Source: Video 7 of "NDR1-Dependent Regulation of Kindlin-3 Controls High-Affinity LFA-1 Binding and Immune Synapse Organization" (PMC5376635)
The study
The authors ask how the T cell integrin LFA-1, which binds ICAM-1, is controlled when mouse T cells meet antigen-presenting cells, using supported lipid bilayers and sliced lymph nodes.

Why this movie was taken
It is the control for an LFA-1 blocking experiment. Dendritic cells loaded with OVA peptide (blue) were injected into mice; a day later brachial lymph nodes were cut, and OVA-specific OT-II T cells (red) were applied to the cut surface, here with isotype control rat IgG. Overlap of red and blue looks magenta. Single two-photon panel, one frame every 15 s; the printed clock (min:s) runs from 00:00 to 07:30. Field about 36.7 µm wide if this is Video 7 (25 µm if Video 8).

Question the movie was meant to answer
How do antigen-specific T cells behave around antigen-loaded dendritic cells, and how long does any contact last?

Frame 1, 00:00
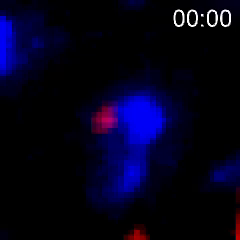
In the lymph node, a CD4 T cell finds its antigen by crawling over dendritic cells and sampling their peptide–MHC II with its receptor. In other work, receptor signalling stops a T cell that finds its match: calcium rises, the actin cytoskeleton reorganises, and LFA-1 shifts to a high-affinity state that grips ICAM-1 on the dendritic cell, helping to build an immunological synapse. Here the dendritic cells carry OVA peptide, which OT-II receptors recognise, and the isotype control IgG should leave LFA-1 free to bind. The movie therefore probes how T cells behave, and how long they stay, when recognition and adhesion are both intact.

At the start, one OT-II cell already lies against the flank of a dendritic cell, which has a bright rounded body and a dimmer extension, probably a dendrite or trailing process. The T cell's signal partly overlaps the dendritic cell's faint margin, which fits close apposition, although at this resolution overlap in depth could look similar. Two more T cells and parts of other dendritic cells lie at the field's edges. A single frame cannot tell a passing scan from a stable, LFA-1-supported arrest, or show when this apposition began; that depends on whether the T cell now stays or crawls on.

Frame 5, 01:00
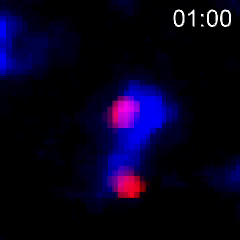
A second OT-II cell has now crawled to the same dendritic cell. It came in from the edge of the field, covered most of the distance in the first half-minute, and slowed sharply once it reached the dimmer extension, to about one micrometre per 15 s, with its signal overlapping the dendritic cell's. Slowing just where the cells meet fits a stop driven by receptor signalling, with LFA-1 binding to ICAM-1 perhaps helping; elsewhere OT-II cells also stopped on peptide-loaded dendritic cells lacking ICAM-1 and ICAM-2 (PMC6682365). It is still creeping, and scanning T cells also pause on their own.

The first OT-II cell has not left. After about 30 s against the flank it shifts about two micrometres onto the dendritic cell body, and the overlap deepens. It is probably enlarging its contact or crawling over the surface, although sliding above or below the body would look similar. One minute of contact argues against the briefest passing touch but does not yet show stable arrest. The third T cell has left the field or the imaged depth.

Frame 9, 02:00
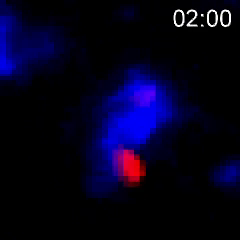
Both OT-II cells stay with the same dendritic cell for another minute, but neither is locked in place, so contact persists while both partners move. The dendritic cell changes shape: its brightest cytoplasm, compact at 01:00, stretches toward the second T cell by 01:30, and its dim extension swings aside and fades, probably through actin-driven remodelling or a change of depth.

The second T cell's overlap disappears at 01:30, when about one micrometre separates it from the dendritic cell's brighter margin. The cell then advances about two micrometres and lengthens against the near end of the body, with part of the overlap restored by 02:00. Its signal also dims and recovers, so it probably moved in depth, and the brief gap need not mean detachment. This weakens the earlier idea of a stop at the extension; crawling along the surface while adhering fits better.

The first T cell creeps about four micrometres to the far end of the body as its signal fades strongly. It is probably moving out of the imaged depth, so continued contact there is less certain.

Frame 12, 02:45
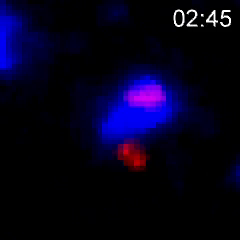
The first OT-II cell is still with its dendritic cell, now settled at the far end of the body: over 45 s it hardly shifts sideways while its signal climbs back and broadens, almost wholly inside the dendritic cell's outline. The earlier suspicion that it was leaving looks wrong; it probably dipped in depth and came back. Staying put for 45 s, within nearly three minutes of association, fits a shift from crawling to a steadier grip, perhaps LFA-1-supported and perhaps with dendritic cell membrane folded around it, though lying above or below the body would look similar.

The second T cell's contact looks weaker. At 02:15 a narrow tip still reaches the body; then the cell pulls that tip in, dims and loses nearly all its overlap. The dendritic cell's dim extension has also gone, so the partner's surface may have withdrawn. The T cell stays slightly elongated and moves only one to two micrometres, toward the body, ending within about half a micrometre of its bright margin, so it is probably touching there.

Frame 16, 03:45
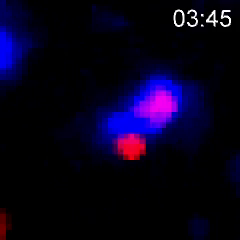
The second OT-II cell renews its contact instead of drifting off. By 03:15 it has advanced two to three micrometres to the near flank of the dendritic cell, brightening strongly and regaining a rim of overlap. That also brings it within about one and a half micrometres of the first T cell. It then backs off about one micrometre but stays rounded against the flank. The weakening noted at 02:45 was therefore transient. Rounding without departure fits a T cell giving up its crawling polarity as receptor signalling and perhaps LFA-1 adhesion take hold, although part of the brightening probably reflects a return to focus.

The first OT-II cell also moves about two micrometres, mostly in the first half-minute, but the end of the dendritic cell holding it shifts the same way. The pair thus stays coupled while the T cell changes shape, making adhesion to a moving partner more likely than independent crawling. Its association now approaches four minutes. The dendritic cell's bright body narrows between its two partners, probably by remodelling or tilting. Another T cell appears at the field's edge from 03:15, not yet near this cluster.

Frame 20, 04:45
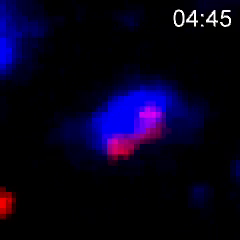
Both OT-II cells remain with the same dendritic cell, now nearly five minutes for the first, and they converge along one flank of it. The first T cell slides about three micrometres toward the second, keeping nearly all its overlap until 04:15. As it goes it stretches and dims, and from 04:15 one end emerges beyond the dendritic cell's outline. The dendritic cell body also shifts nearly three micrometres, and pushes a dim process out beyond its other end, but its path differs from the T cell's. About two micrometres of the slide are therefore across the dendritic cell's own surface, which weakens the earlier idea of a fixed grip; crawling while still adhering fits better.

The second T cell stays at the flank, dims, and from 04:30 spreads toward the first until their signals join. The T cells may be touching, perhaps through LFA-1 and ICAM-1 on each other, but blur or overlap in depth could also join them. The T cell at the field's edge nearly vanishes at 04:15; the signal returns about four micrometres along the edge, from a fast crawler or another cell, without approaching.

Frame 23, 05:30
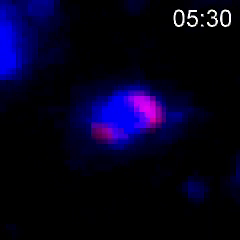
Both OT-II cells remain with the dendritic cell but separate along its surface, so each now holds its own side of a shared partner. Their joined signals thin to a dim strand at 05:00 and part by 05:15, and dendritic cell cytoplasm fills the gap, so this suspected T cell–T cell contact was at most brief. The two bodies stayed distinct while joined, so they are probably still the same two cells in the same places.

The first T cell draws its exposed end back within the dendritic cell's outline by 05:15, having moved about two micrometres away from its neighbour, then forms a broad, brightly overlapping band along one end. It may be flattening into a wider contact, though a change in depth could also produce this. The second shifts about three micrometres around the flank, dimming by 05:30 but overlapping the dendritic cell over most of its area.

The dendritic cell body becomes more compact, perhaps by remodelling. Association lasting five and a half minutes favours persistent, mobile adhesion over brief scanning. The T cell at the field's edge is gone by 05:15.

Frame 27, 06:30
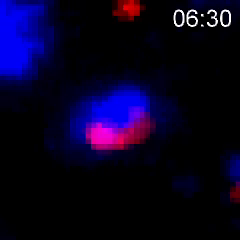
Both OT-II cells stay with the dendritic cell, now for six and a half minutes in the first cell's case, but their grips diverge. The T cell that formed the broad band slides three to four micrometres down the flank toward its neighbour, mostly by 06:00, then thins and loses most of its overlap by 06:15. That weakens my suggestion of a widening contact; crawling while adhering fits better, though a little overlap returns by 06:30.

The other T cell stays within about one micrometre, brightens early, then rounds up and overlaps the dendritic cell more. This may be a firmer hold, or partly a return to focus. The two signals are already joined again by 05:45, through a dimmer strand along the dendritic cell's margin that persists and strengthens by 06:30. T cell–T cell touching may therefore recur and last longer this time, if they are at the same depth.

Away from this cluster, a T cell at the field's edge appears to cover about four micrometres in 15 s and is gone by 06:30; the attached cells typically move under one micrometre in that time. Free T cells therefore probably still crawl fast in this slice, suggesting that the dendritic cell is retaining its partners.

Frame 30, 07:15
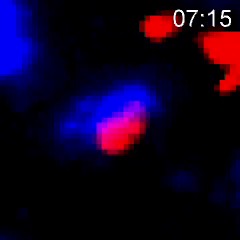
The dendritic cell still holds T cell signal against one flank after more than seven minutes, so retention outlasts the crawling. The two OT-II cells' signals stay joined. Their dimmer arm and brighter end remain distinct until 07:00, then become one broad, bright body by 07:15. That body covers about twice the area of a free OT-II cell of similar brightness nearby, so both cells have probably packed together on the flank, although one cell that has spread is not excluded. Overlap at the brighter end thins by 07:00, then a band returns along the inner side, fitting adhesion that is repeatedly adjusted, perhaps through LFA-1 and actin.

The dendritic cell lengthens and regains a dim extension on the side away from the T cells, perhaps a dendrite re-extending or returning to focus.

Nearby, one T cell barely moves until 07:00, then covers about four to five micrometres in 15 s. Another pushes in from the edge, lobed like a crawling cell, though its size suggests two touching cells. Neither has reached the dendritic cell, but the first cell's speed strengthens the contrast with its slow partners.

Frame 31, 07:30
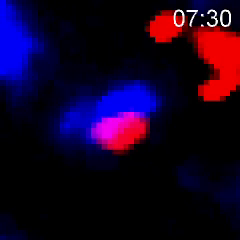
The dendritic cell keeps its hold to the end: T cell signal stays on the same flank, its centre moving less than about one micrometre. The T cell body draws in the end that lay along the dendritic cell by one to two micrometres and reaches slightly further at the other end, nearest the dim extension, where overlap strengthens. The contact is probably being redistributed rather than released, perhaps by actin and LFA-1, although a small change in depth could look the same. The body is still about twice the size of one free OT-II cell, so both cells probably remain.

The lobed T cell at the field's edge, probably two touching cells, pushes a lobe about three micrometres inward but is still nearly six micrometres short of the dendritic cell.

Association therefore spans the whole seven and a half minutes for at least one T cell, with neither its start nor its end seen. In intact nodes nearly all contacts of OT-II cells with peptide-loaded dendritic cells lasted over five minutes, and those of non-specific T cells were shorter (PMC6682365). That supports durable but mobile adhesion. Whether LFA-1 sustains it needs the antibody-blocked comparison.

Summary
OT-II T cells search the lymph node by crawling and sampling peptide–MHC II on dendritic cells. In other work, receptor recognition slows them and raises LFA-1 affinity for ICAM-1. Here one T cell already lies against a dendritic cell at 00:00, and a second crawls in and slows there by 01:00. Both then remain associated but mobile, typically shifting under one micrometre per 15 s. By 02:00 they occupy opposite ends of the body, and by 03:45 the first moves together with the dendritic cell end holding it. They converge along one flank at 04:45, separate by 05:15, and their signals rejoin at 05:45 and stay joined. The dendritic cell meanwhile shifts several micrometres and redistributes its cytoplasm and extensions, probably through actin remodelling. By 07:15 one broad body lies on the flank, about twice the area of a free T cell, so both cells probably remain. Overlap rises and falls throughout, fitting adhesion that is adjusted rather than locked, although changes in depth contribute. T cells away from the cluster sometimes cover four to five micrometres in 15 s.

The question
The movie answers this partly. Antigen-specific T cells slow at the loaded dendritic cell and stay, while shifting and changing shape on its surface. At least one association probably lasts the full 7.5 minutes (00:00, 02:00, 04:45, 06:30 and 07:30). The second T cell stays for at least about six minutes, since two bodies remain distinct until 07:00. These are minimum durations, because neither the first contact's start nor any clear release is seen. Overlap is not proof of membrane contact. In the study's LFA-1-blocked movie, one T cell lingers about three minutes at one dendritic cell, touches a second for about one minute, and moves off. That contrast fits LFA-1-supported retention, but it is one example per condition, and there is no unloaded dendritic cell to test antigen. In intact nodes, dendritic cells lacking ICAM-1 and ICAM-2 still stopped OT-II cells and had similar contact durations within 40 minutes of imaging, yet formed fewer stable conjugates (PMC6682365), so recognition alone may explain some of the retention.

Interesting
First, the T cells move over the dendritic cell without leaving, most clearly between 04:00 and 06:00. This could be a kinapse, a moving synapse that signals during crawling; on artificial stimulatory spots, durable T cell interactions do not need a stable synapse (PMC5775504). I am moderately sure of the movement and unsure of signalling; fast three-dimensional imaging with a calcium reporter would test it.

Second, two T cells share one dendritic cell and their signals join twice, briefly around 04:30–05:00 and then from 05:45 to the end. They might touch through LFA-1 and ICAM-1, which bind activated T cells to each other in other settings (PMC6143661), and exchange cytokines such as IL-2. Sharing is fairly sure, touching is not. Differently labelled T cells, higher resolution and ICAM-1-deficient T cells would test it.

Third, the dendritic cell changes shape while engaged: its original extension fades by 02:45, a dim process appears at one end around 04:45, and a brighter one forms away from the T cells by 07:15. It may be reorganising its actin around the contacts, or simply probing or tilting; my confidence is low. Membrane and actin reporters in dendritic cells with and without peptide would distinguish these.

